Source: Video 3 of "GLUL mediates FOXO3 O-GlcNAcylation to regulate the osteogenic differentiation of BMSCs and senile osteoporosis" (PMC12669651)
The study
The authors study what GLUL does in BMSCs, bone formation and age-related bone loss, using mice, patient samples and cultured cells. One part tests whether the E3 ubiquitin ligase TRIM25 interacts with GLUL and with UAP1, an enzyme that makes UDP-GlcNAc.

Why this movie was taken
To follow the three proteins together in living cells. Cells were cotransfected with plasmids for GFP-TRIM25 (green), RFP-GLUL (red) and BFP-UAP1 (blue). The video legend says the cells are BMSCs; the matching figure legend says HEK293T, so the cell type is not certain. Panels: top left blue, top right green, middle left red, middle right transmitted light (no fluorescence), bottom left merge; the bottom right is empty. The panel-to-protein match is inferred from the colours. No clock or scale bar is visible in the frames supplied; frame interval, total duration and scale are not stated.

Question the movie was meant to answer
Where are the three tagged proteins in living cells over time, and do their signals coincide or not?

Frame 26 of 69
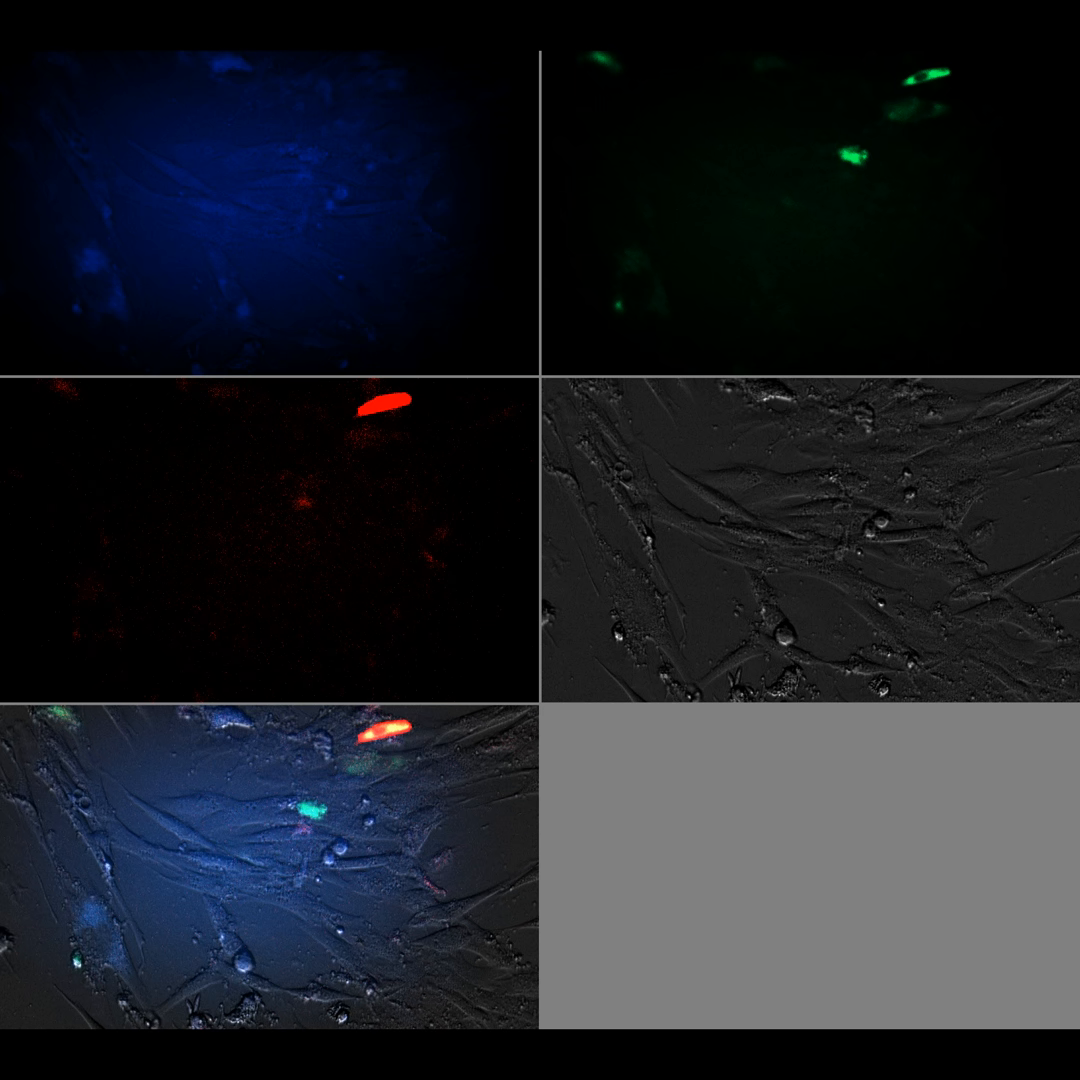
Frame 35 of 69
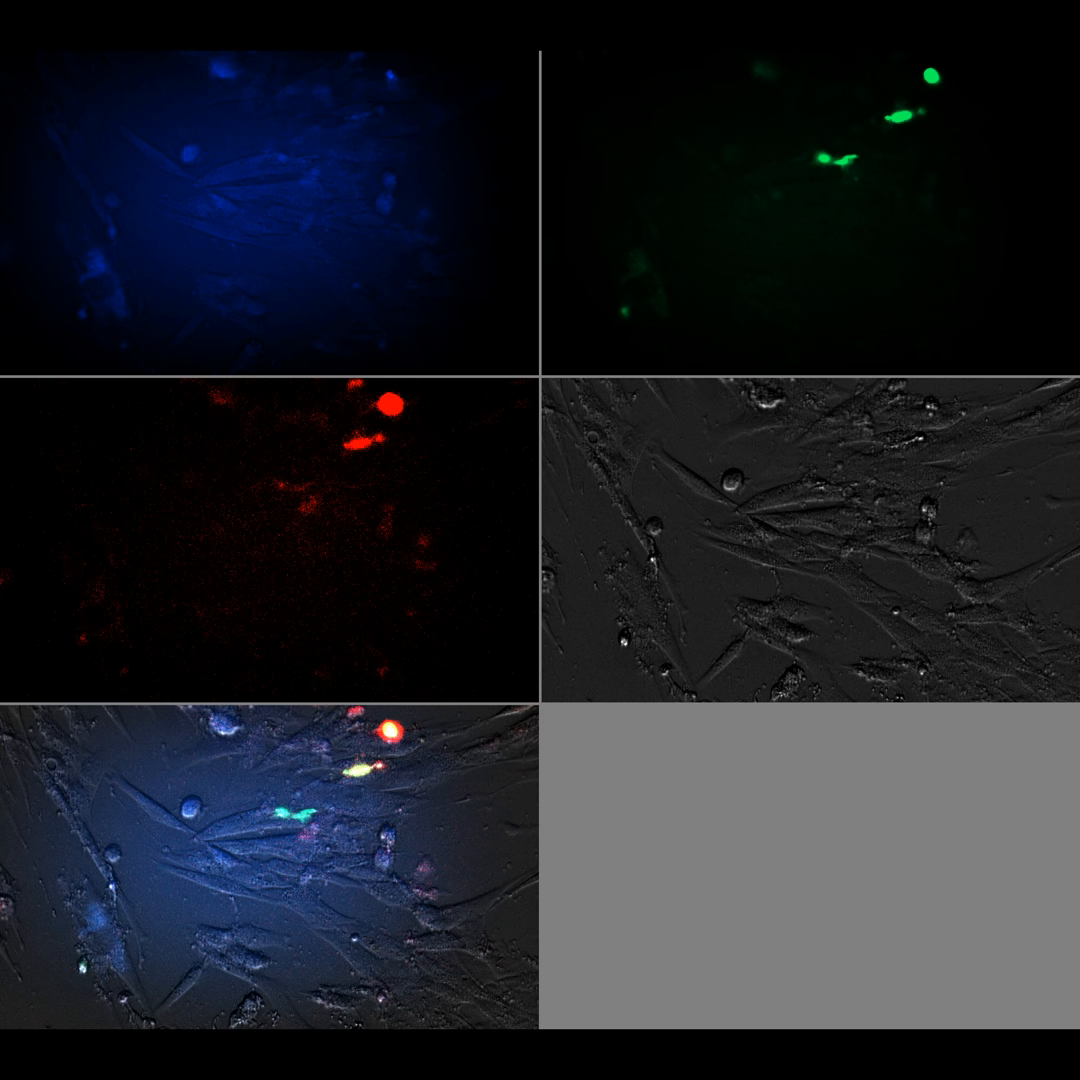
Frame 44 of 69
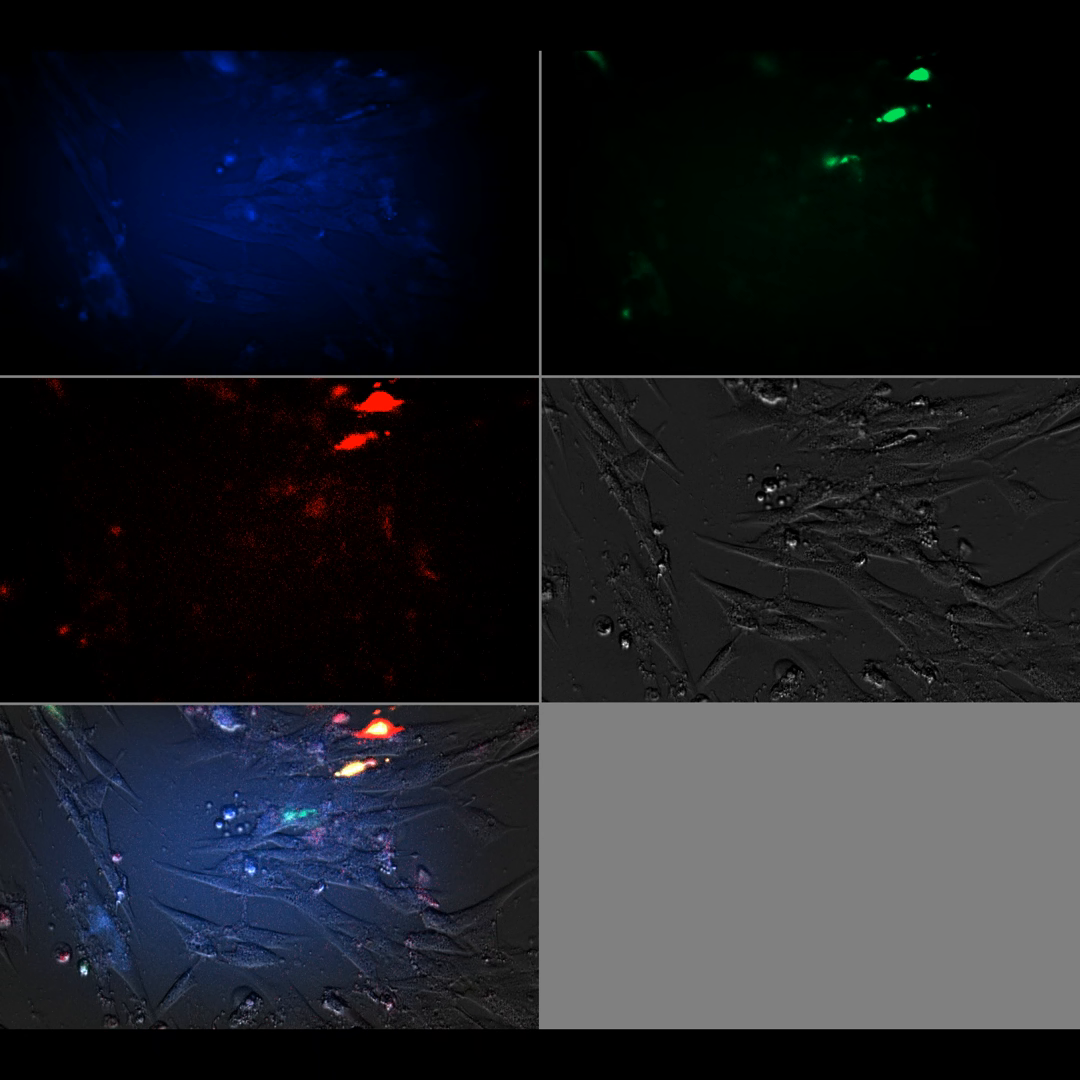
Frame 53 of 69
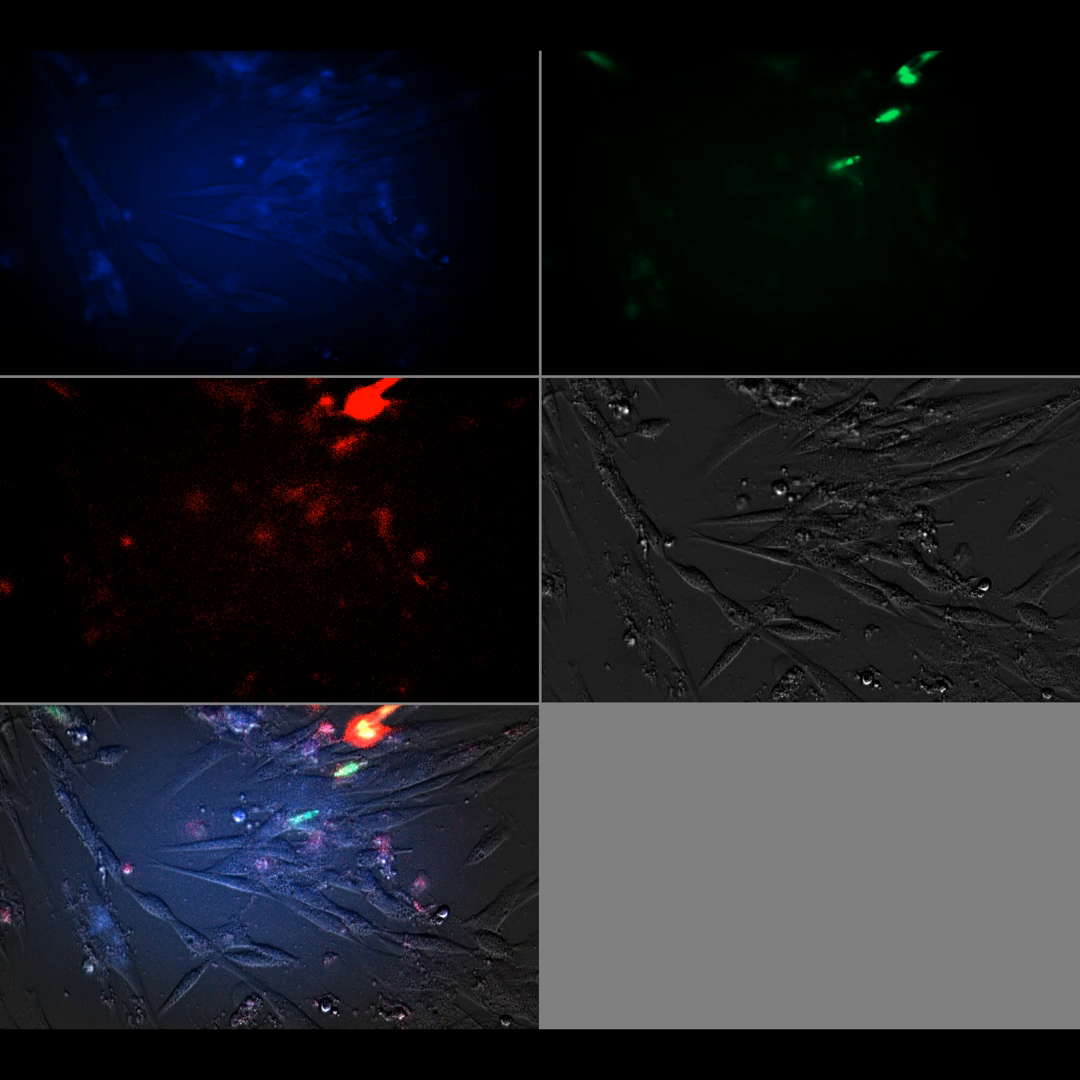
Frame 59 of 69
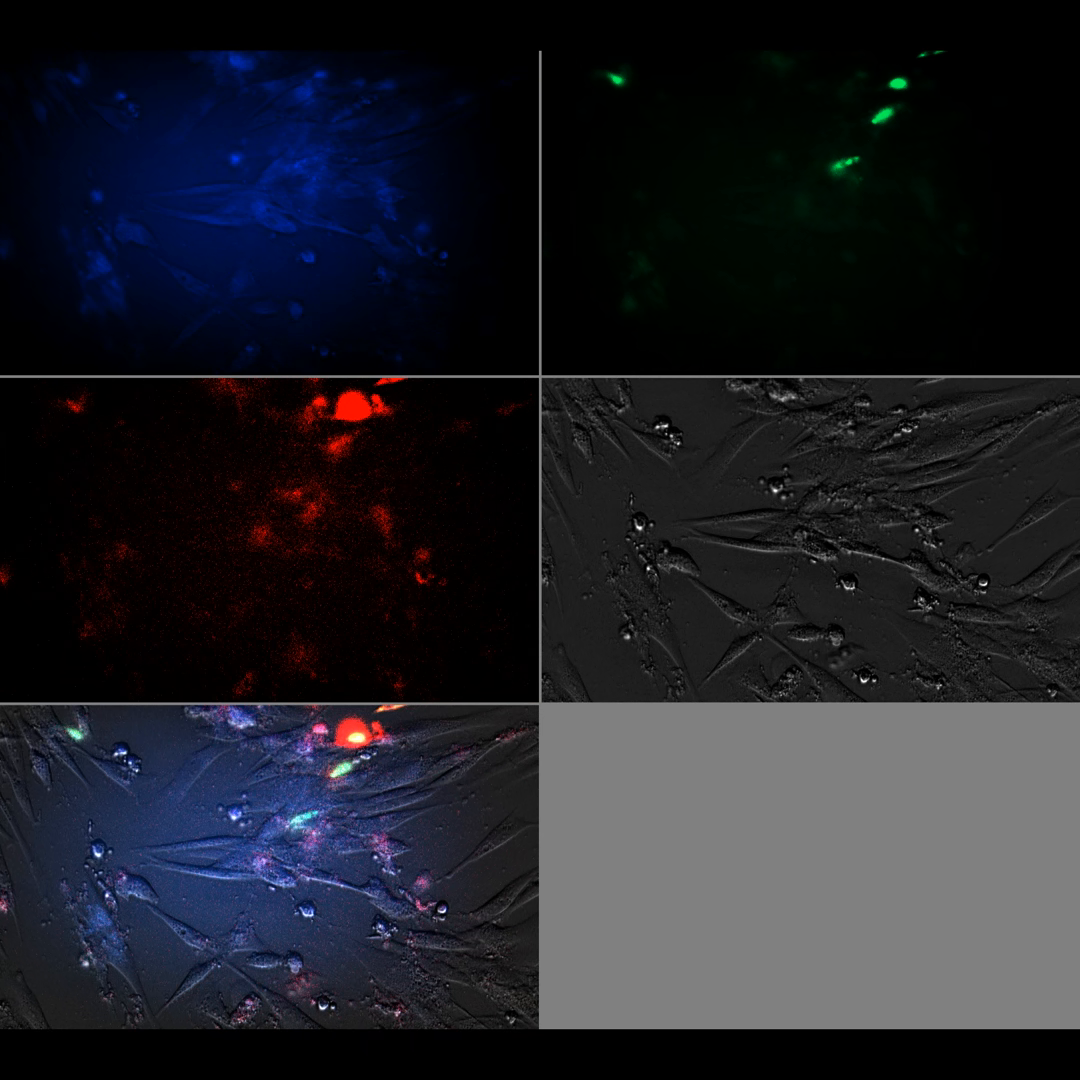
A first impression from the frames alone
Cell collapse and clearing centre on the illuminated middle, and the TRIM25 cells collapse in order toward the edge. Seen: the cell-poor space opens roughly where the UAP1-channel haze peaks, while many cells at the margins stay spindle-shaped to frame 69. The three TRIM25 cells on one line contract in sequence: nearer central cell by frame 26, second central cell by about 32, edge cell by 35. Known: short-wavelength light can injure cells through oxidants. Inference: local light dose, rather than GLUL, TRIM25 or UAP1, may set when cells collapse. If so, late colocalization is measured in light-damaged cells. The curved cell is an exception: it collapses at frame 26 although it lies near the margin. Cell-to-cell spread of contraction along the line is an alternative.

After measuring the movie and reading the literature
Cells collapse on camera; cause not settled
In this one movie a stem-cell layer thins and many cells round up, with more rounded material near the bright middle at the end, but neither the light nor the introduced proteins can be shown to set when cells collapse.

Tests that would decide the cause cannot be run here: an unexposed neighbouring field, an exposed untransfected dish, a fluorescent-protein-only transfection, a viability dye, and one-by-one tracking of overlapping unlabelled cells. The tests that could be run mostly went against light as the timer.

The movie shows a spread layer of spindle cells that thins, retracts and partly rounds up. The blue haze is a usable proxy for illumination: a smooth dome that persists over bare ground and recurs in Fig. 4E. It is not a dose measurement.

The three cells on the line do contract outward, 3 of 3, at frames 26, 31 and 35. That order arises by chance one time in six, and at least two other labelled objects break it: the curved cell, and a lower-left body already round by 18 at low haze.

By the end, rounded material per initial cell cover is two to three times higher in the brighter zones, and movement at frame 63 peaks there. But the shift test is not significant (p 0.061), the right side is worse than the left at similar haze, and initial density predicts rounding about as well. Bare ground grows as much in the dimmest zone up to frame 35, and final bareness is unrelated to haze. The central hole opens only in frames 63-69. Onset of 17 events does not follow haze, with low power.

Labelled cells might fail first: 5 of about 7 labelled objects are contracted by frame 38. The matching area test gives p about 0.02, but it depends on 2 of 7 objects, and several unlabelled clumps are present equally early. I therefore do not claim labelled-first as a rule. One unlabelled cell in the bright region appears to divide at frames 22-26, so light had not generally disabled cells there.

One practical point holds for frame 69 of this movie. Rounded material covers 22% of the field but holds 72% of bright green and 71% of bright red pixels: 3 of 4 green objects and 19 of 23 red objects lie at least half in it. Late overlap is thus read mostly from thick, contracted cells, where overlap is weak evidence of interaction. That they are damaged is inferred from shape.

The two HEK movies change late without a centre but are poor controls. The passages read in the paper do not mention collapse. The nearest work opened, PMC4611486, already shows light harm raised by transfection and labelling.

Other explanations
1) Local light dose as main timer (about 25%). For: graded late rounding, three-cell order, late central burst, published short-wavelength harm. Against: no onset correlation, equal early bare gain at low haze, early low-haze rounding, side asymmetry, density confound, division in the bright region; three-cell order has a 1-in-6 chance. 2) Transfection or label load makes expressing cells fail first (about 15% as main cause). For: 5 of 7 by shape. Against: area excess from 2 of 7, early unlabelled clumps. 3) Contraction spread along the line (about 8%). For: 4-5 frame spacing. Against: spread cells lie between; the curved cell collapses with the near one. 4) TRIM25-, GLUL- or UAP1-specific toxicity (about 4%): no fluorescent-protein-only control; unlabelled cells collapse too. 5) Medium, temperature, CO2 or serum failure alone (about 3%): fits the field-wide change, not the graded late rounding.

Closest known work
Nearest opened: PMC4611486 (passages). Same: 405 nm is most harmful, and transfection and labelling each lower the tolerated intensity. Differs: controlled doses in U2OS, COS-7, HeLa with non-irradiated cells. PMC12738901 PhotoFiTT (passages): near-UV delays mitosis from 0.6 J/cm2, and similar patterns can come from temperature, media or cumulative damage, so a control is needed. Differs: CHO/HeLa, known dose. Abstract only: PMC8718804 (blue light and PC3 motility), PMC6323439 (lipid/polymer transfection toxicity in human BMSCs), PMC8481267 and PMC9818768 (TRIM25 limits cell death). Left as new: only that this movie's cells collapse during recording; no new principle.

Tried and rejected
Bare area vs haze at four thresholds: no late link. Onset vs haze: no link, low power. Haze as UAP1 signal: rejected, it persists over bare ground. Splice or drift: none found. Centre bias in HEK movies: absent. Labelled-first as a general rule: my first draft claimed it; withdrawn after the per-object count. The a check quintile comparison (labelled 0-38%, unlabelled 0.8-11%) treats pixels as samples; labelled was lower in 2 of 5 quintiles (0 vs 0.8% and 0 vs 5.2%). Video 2 analysis ran out of memory in a check and was redone in a check.

